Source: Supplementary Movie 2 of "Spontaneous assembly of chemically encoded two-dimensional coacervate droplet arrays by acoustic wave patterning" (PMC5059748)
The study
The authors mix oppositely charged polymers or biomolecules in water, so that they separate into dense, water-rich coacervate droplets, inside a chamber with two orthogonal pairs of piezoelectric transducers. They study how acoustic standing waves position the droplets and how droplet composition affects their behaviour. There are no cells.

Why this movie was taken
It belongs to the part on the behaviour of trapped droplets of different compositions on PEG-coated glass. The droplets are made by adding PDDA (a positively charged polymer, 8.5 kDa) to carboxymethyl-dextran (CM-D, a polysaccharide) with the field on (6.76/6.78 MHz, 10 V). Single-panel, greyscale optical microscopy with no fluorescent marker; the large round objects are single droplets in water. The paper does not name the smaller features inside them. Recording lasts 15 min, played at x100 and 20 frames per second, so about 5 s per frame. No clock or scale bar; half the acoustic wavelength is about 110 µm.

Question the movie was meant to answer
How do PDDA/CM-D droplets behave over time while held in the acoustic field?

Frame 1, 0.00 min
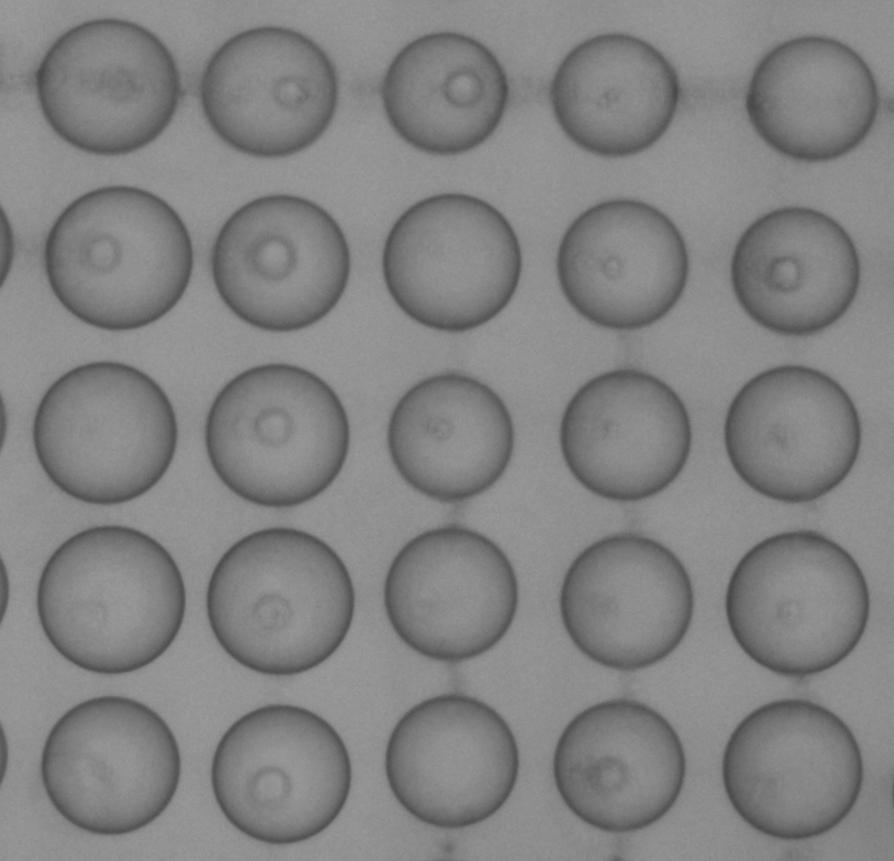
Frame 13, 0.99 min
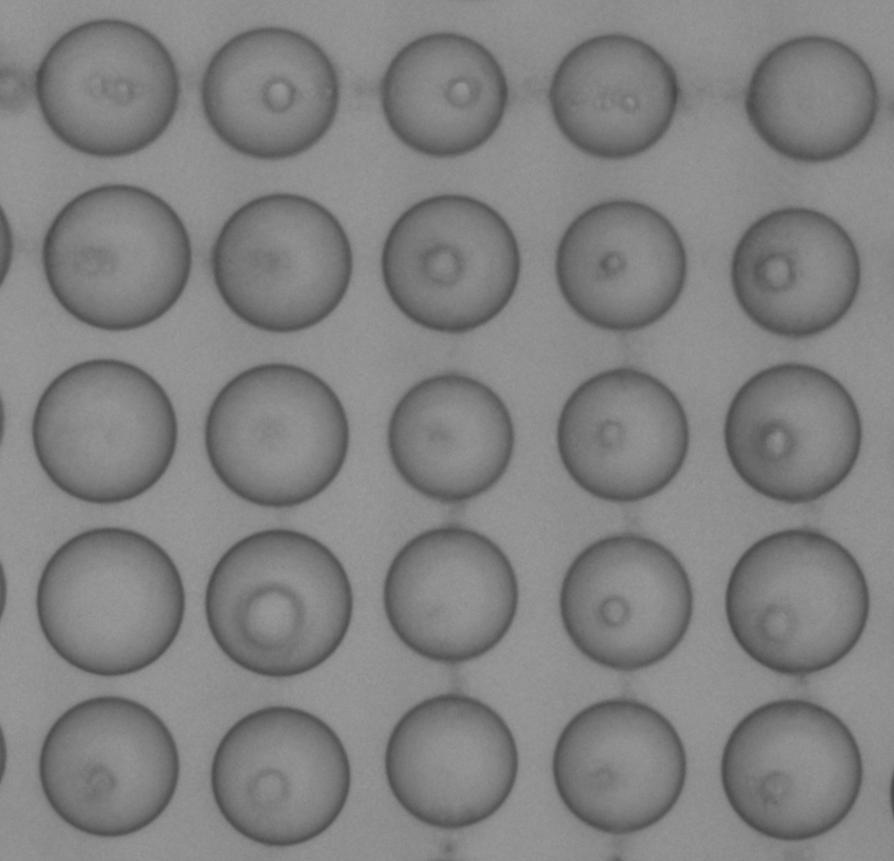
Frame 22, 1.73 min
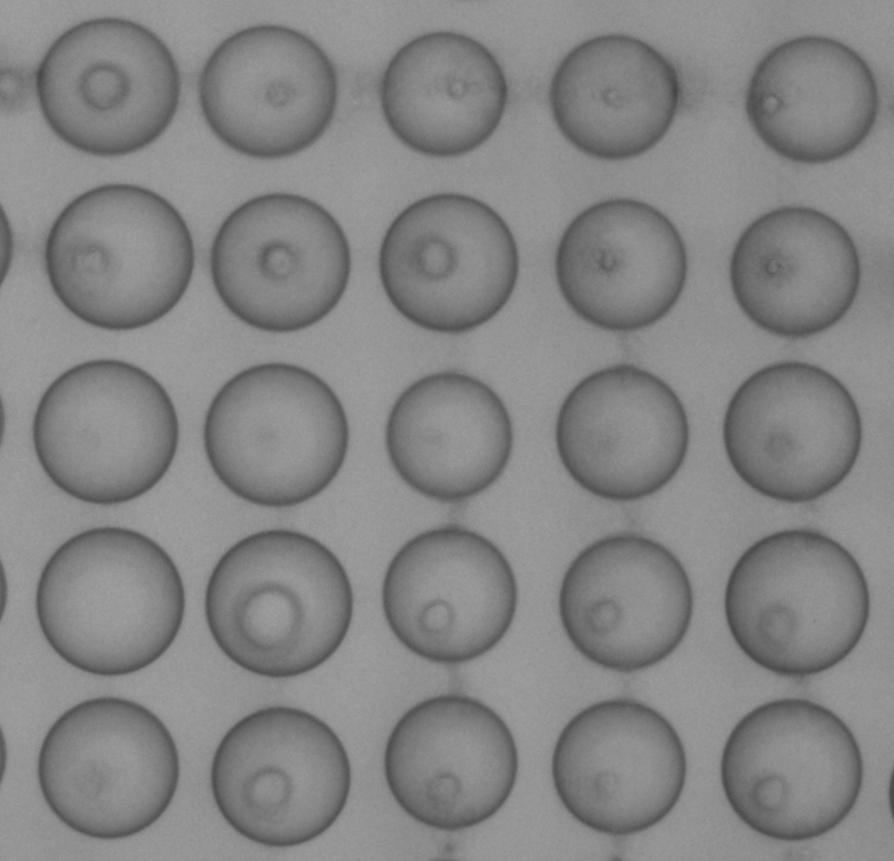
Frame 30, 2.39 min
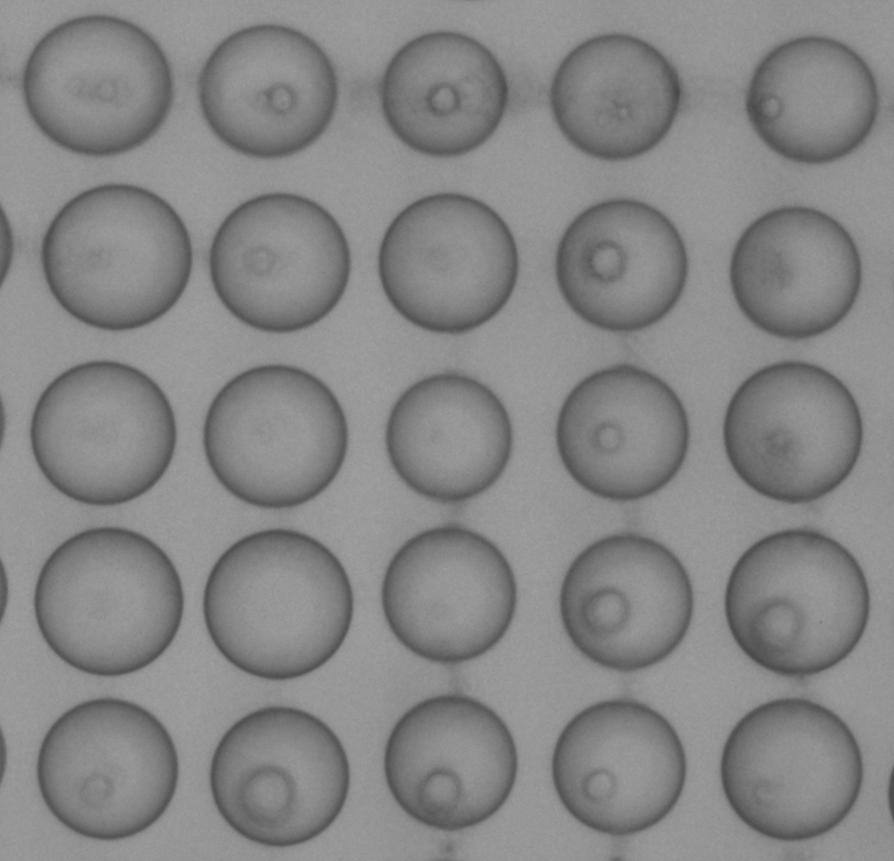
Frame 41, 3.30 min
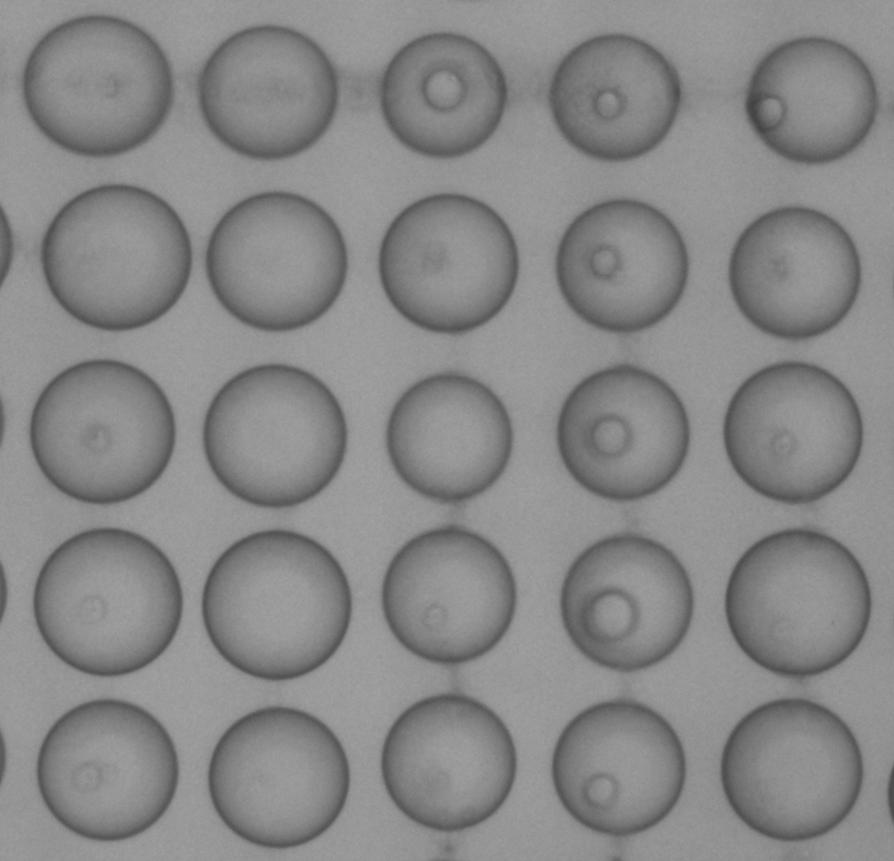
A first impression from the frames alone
Satellites may mark the acoustic trap centre better than the hosts do. Seen: satellites return to nearly the same off-centre spot within each host. In the last column the top host sits displaced outward from the hosts below, yet its satellite lies at its inner edge (1.65-3.8 min), roughly in line with the satellites of the lower hosts. Several bottom-row satellites are offset in a similar direction. Inference: small mobile bodies may settle near the local pressure minimum while large hosts are held slightly away from it by adhesion, history or neighbour forces. If so, the offset measures how far each host is from its trap centre. Streaming or a tilted optical path could also produce a shared offset.

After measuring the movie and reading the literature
Small droplets keep a grid their hosts miss
In one movie, small droplets that form over 25 large ones settle on average at places that do not depend on where each large droplet has slipped, but they wander too much to mark the exact centre of the sound trap.

The tests that would settle this (tracer beads, a frequency step, height by confocal stacks) cannot be run on this movie, and the proposed lattice test came out mixed.

What is seen: small rings recur off-centre over all 25 hosts. They gather from fine material, grow, and vanish between two frames. At 60 such moments the host radius rises in 56, and in 45 by more than the control 95th percentile; the step follows satellite size. In the bottom-right host a large ring is lost between frames 142 and 143 and a new patch appears in the same area within two frames. I infer outside droplets that fuse with the host, not vacuoles. Their height was not measured.

Do satellites mark the trap better than hosts? One half survives, for 25 sites in one movie. Whatever direction a host is displaced, the mean satellite offset cancels it (slopes -1.16 and -1.04), and offsets shuffled among hosts never gave so regular a grid (0 of 5000; also without the top-right host and in rows 1-4). Something outside the host positions the satellites. Whether that is the acoustic field or flow across the chamber is untested.

The stronger half is not supported. In frame-weighted medians only 12 of 25 satellites lie nearer their grid than their host does, and in single frames satellites fit better in only 24 of 99. Averaging by episode favours satellites (4.95 vs 7.77 px), but that choice was made afterwards and the difference is not significant without the top-right host. That satellite first overshoots its predicted place by 14 px, then misses by 7 px the other way, then by 3 px, while its host stays about 20 px off the host grid. Drifts in different parts of the array do not agree. Streaks between hosts favour neither population.

Movie 1 also has satellites over hosts, but its measured lattice went the other way, with weak detection. Movies 3 and 4 are not testable.

The nearest paper is the source itself: it reports three-dimensional trapping, settling, coalescence at nodes and capture of droplets grown in suspension. Figs 1, 2 and Supplementary Fig. 7, which shows this preparation, do not plot satellites. What is left as new is the stepwise host growth and the independence of satellite from host position. Smaller bodies are also more exposed to streaming, a reason not to treat them as exact markers. I score this as a modest new case of known physics.

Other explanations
1. Vacuole held in the host: for, always seen within the outline; against, host grows in 56 of 60 losses and offsets do not travel with the host. 0.04.
2. Tilted light path or lensing by the host: for, shared mean offset (-7, +4 px); against, offsets cancel host errors site by site and drift. 0.05 as whole cause, 0.4 as part of the mean shift.
3. Host-centred streaming or attraction: for, the paper suggests streaming for spinning, and the early top-right satellite overshoots; against, slope near -1. 0.1.
4. Chamber-wide streaming or convection: for, shared drift and a smooth offset field (affine R2 0.41/0.45, null 95% 0.24). Not excluded: 0.25 as main cause, 0.4 as contributor.
5. Adhesion pinning hosts: for, hosts move little while satellites move; the paper reports weaker but present attachment. Compatible, untested.
6. One outlier plus averaging choice explains the apparent lattice superiority: for, CIs cross zero without the top-right host and only 12 of 25 sites favour satellites. I hold this at 0.6 for superiority. It does not explain the shuffling result.

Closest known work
Nearest: PMC5059748 (source, opened). Same movie; already gives 3D trapping, settling, coalescence at nodes and late capture of suspended droplets. Left as new: repeated one-step host growth as satellites vanish (56 of 60), and satellite mean positions that ignore host displacement (25 sites, one movie).
PMC5539529 (passages): radiation force dominates for larger particles, streaming affects smaller ones. Same competing forces, solid beads, no settled host; it weakens the idea that a smaller body is the better marker.
PMC12512227 (passages): 30 um beads levitated to a node 640 um above a surface in water, under 6% positional error. Same principle of a suspended body at a node; different device, no droplets.
PMC7074662 (abstract only): secondary forces between cells and fixed beads in a standing wave.
Four searches found no match; the search was limited.

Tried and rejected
A check indexed detections in the wrong order; its satellite results are void, redone in a check. A check offsets were biased by shading and dropped. Episode means were adopted after frame-weighted medians showed almost no difference (6.65 vs 6.85 px), so the lattice advantage is exploratory. Drift in sub-blocks of sites is unstable: left vs right columns do not correlate (0.06 x, 0.05 y), upper vs lower rows -0.14 and -0.02, and top row vs the rest 0.79 in x but -0.28 in y; so the drift is not shown to be array-wide. In some blocks host and satellite drift correlate at 0.82-0.99, which I attribute to missing sites but did not test. Movie 1 at low thresholds picks up rim texture; its 18 fusion-like steps (median +0.24 px, control +0.014) lie within its own 95% noise of 0.26. The jump at frames 176-177 is not a host displacement (0.06 px).

